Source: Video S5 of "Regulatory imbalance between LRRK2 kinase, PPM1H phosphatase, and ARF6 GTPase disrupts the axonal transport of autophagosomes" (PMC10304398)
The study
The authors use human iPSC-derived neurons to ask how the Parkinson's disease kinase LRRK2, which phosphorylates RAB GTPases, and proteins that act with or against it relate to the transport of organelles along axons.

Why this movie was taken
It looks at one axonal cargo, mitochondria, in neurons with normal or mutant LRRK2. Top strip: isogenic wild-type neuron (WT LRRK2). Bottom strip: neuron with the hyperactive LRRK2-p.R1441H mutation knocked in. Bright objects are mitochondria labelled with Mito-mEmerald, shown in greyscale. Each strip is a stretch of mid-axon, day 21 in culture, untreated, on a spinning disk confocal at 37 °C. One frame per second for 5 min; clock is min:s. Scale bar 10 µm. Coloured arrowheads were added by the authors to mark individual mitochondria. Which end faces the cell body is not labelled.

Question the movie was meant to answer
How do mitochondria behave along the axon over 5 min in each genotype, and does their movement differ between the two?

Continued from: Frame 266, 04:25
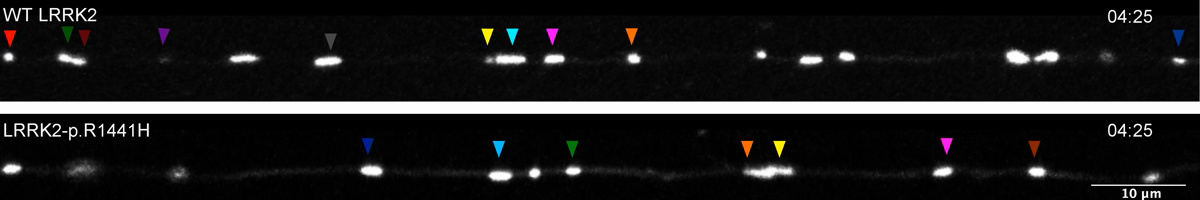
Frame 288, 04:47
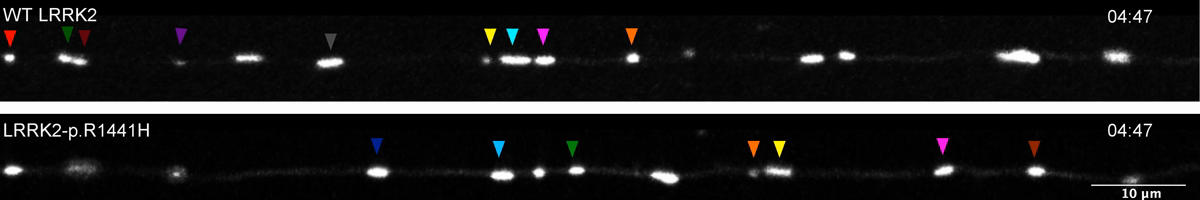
Motors restart the compact wild-type mitochondrion after a long halt, while a mutant one passes a neighbour and then loses speed in clear axon. In the wild-type axon, the compact mitochondrion that had slipped back waits until about 04:41, then resumes its outbound heading from the parked body at about 1.2 µm/s or more. The faint one beyond the dim resident edges about 1 µm toward the edge by 04:32, then disappears as a large mitochondrion enters; exit or overlap is possible. The newcomer speeds from about 0.6 to 1 µm/s and blurs as it overlaps that resident, so the dimness is probably defocus. The split cluster rejoins and shortens by about 1 µm, favouring neighbours sliding over one another, though re-fusion remains possible. The faint one that had run past the elongated mitochondrion turns back toward it, covering over 4 µm by 04:38, then reverses again by about 2 µm, suggesting opposed motors or repeated motor switching.

In the R1441H axon, the larger mitochondrion clears the tiny one at about 1.6 µm/s, leaving it behind, nearly stalls from 04:32 to 04:40, then creeps onward. Motor disengagement or tethering fits better than obstruction by a visible mitochondrion.

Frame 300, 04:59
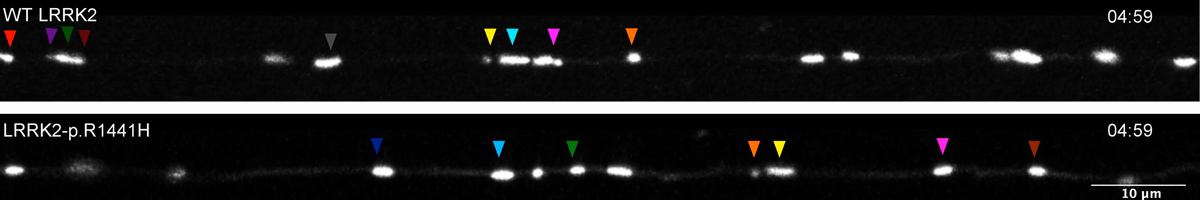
Motors restart halted mitochondria in both axons. In the wild-type axon, a faint mitochondrion stays still until about 04:50, then accelerates to 1.5–1.8 µm/s and enters the parked pair, with a body protruding beyond by 04:59. The compact one crosses another parked mitochondrion at 1.3–2 µm/s without displacing it. It slows to about 0.5 µm/s just before touching the next, which had itself shifted about 1 µm. The elongated creeper moves about 3 µm, opposite to the faint one. A dimmer body slides out of the large cluster, favouring loosely apposed neighbours, the recent large arrival stays on the dim resident, and another mitochondrion enters as the movie ends.

In the R1441H axon, the larger mitochondrion rests until about 04:51, runs at 0.7–1 µm/s, pauses in clear axon and advances again, while most others stay parked.

Across the five minutes, both axons show bidirectional runs, reversible pauses and passage without proven lasting capture. R1441H therefore causes no obvious block of mitochondrial transport here. That would be consistent with any defect being cargo-selective, which this movie does not test, and two axons cannot exclude a modest difference.

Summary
Axonal mitochondria move by switching between motor-driven haulage and rest. In other neurons, Miro–TRAK links them to kinesin-1 and dynein, while anchors such as syntaphilin hold residents [PMC8077471]. In both axons here, many mitochondria keep their positions for most of five minutes while a minority travel between them. By 00:28 wild-type mitochondria run both ways at about 1 µm/s. R1441H traffic is bidirectional by 00:40, with bursts of 2–3 µm/s. Movers stop in clear axon or beside residents, then restart, often in their earlier direction, even after half a minute (R1441H 02:10–02:48). Oppositely moving mitochondria merge and separate in R1441H at 01:39–01:47 and in wild type at 02:10–02:29 and 03:51–04:07. Most resolved mergers therefore look like passage rather than lasting fusion. R1441H shows a lull at 02:48–03:22, then fast movement resumes by 03:51, and a mitochondrion parked for four minutes departs at about 04:02. At 04:47–04:59 movers in both axons still halt and restart. Neither axon develops an obvious pile-up.

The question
The movie answers the descriptive half clearly. In each genotype most mitochondria rest, while others make bidirectional runs with pauses and reversals. It answers the comparison only partly. R1441H does not block mitochondrial transport in this axon: fast runs and passages appear at 00:40–01:22, 01:39–02:10 and 03:22–04:25, alongside similar wild-type behaviour. About nine wild-type and six R1441H mitochondria travel more than 10 µm, from starting populations of about fifteen and ten, so the mobile share looks similar. R1441H had the fastest sustained run (about 2.5 µm/s for 10 s) and also the quietest interval, but one wild-type mitochondrion briefly reached 2–3 µm/s too. One axon per genotype, with unmarked polarity, cannot exclude a modest change in moving fraction, pausing or directional balance. That needs blinded tracking across many neurons and independent cultures. Untreated axons also leave damage responses untested: in other work LRRK2-G2019S delayed mitochondrial arrest only after damage [PMC12312394].

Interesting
1. Residents seem to delay movers in both genotypes (01:14–01:22, 02:10–02:29). Crowding, local tethers or microtubule ends could cause this. I am moderately sure of the association, but pauses also occur in clear axon. Pause rates could be compared with randomised positions, with microtubule ends labelled and syntaphilin depleted.

2. One faint wild-type mitochondrion leaves a parked neighbour at 00:56, wanders about 13 µm out by 01:25, returns in stages and crosses it near 02:07. It then makes a 4 µm excursion from the next resident (02:29–02:48) and reverses again at 04:07–04:47. I am confident of the reversals, less of the cause. Reconstituted TRAK complexes moving with dynein exclude kinesin-1 [PMC10011603], which favours motor switching over tug-of-war. Imaging tagged TRAK on single mitochondria, with acute motor inhibition, could separate these.

3. One author-marked R1441H mitochondrion travels roughly 80 µm between 01:14 and 02:30, then stays within about 6 µm until 04:59, jerking back 2–4 µm near 03:27 and 03:52 and creeping forward between. It has probably turned from mover into loosely held resident. The change of state is clear, its permanence uncertain. Longer imaging with calcium and ATP reporters could test whether local signals set where it stops.

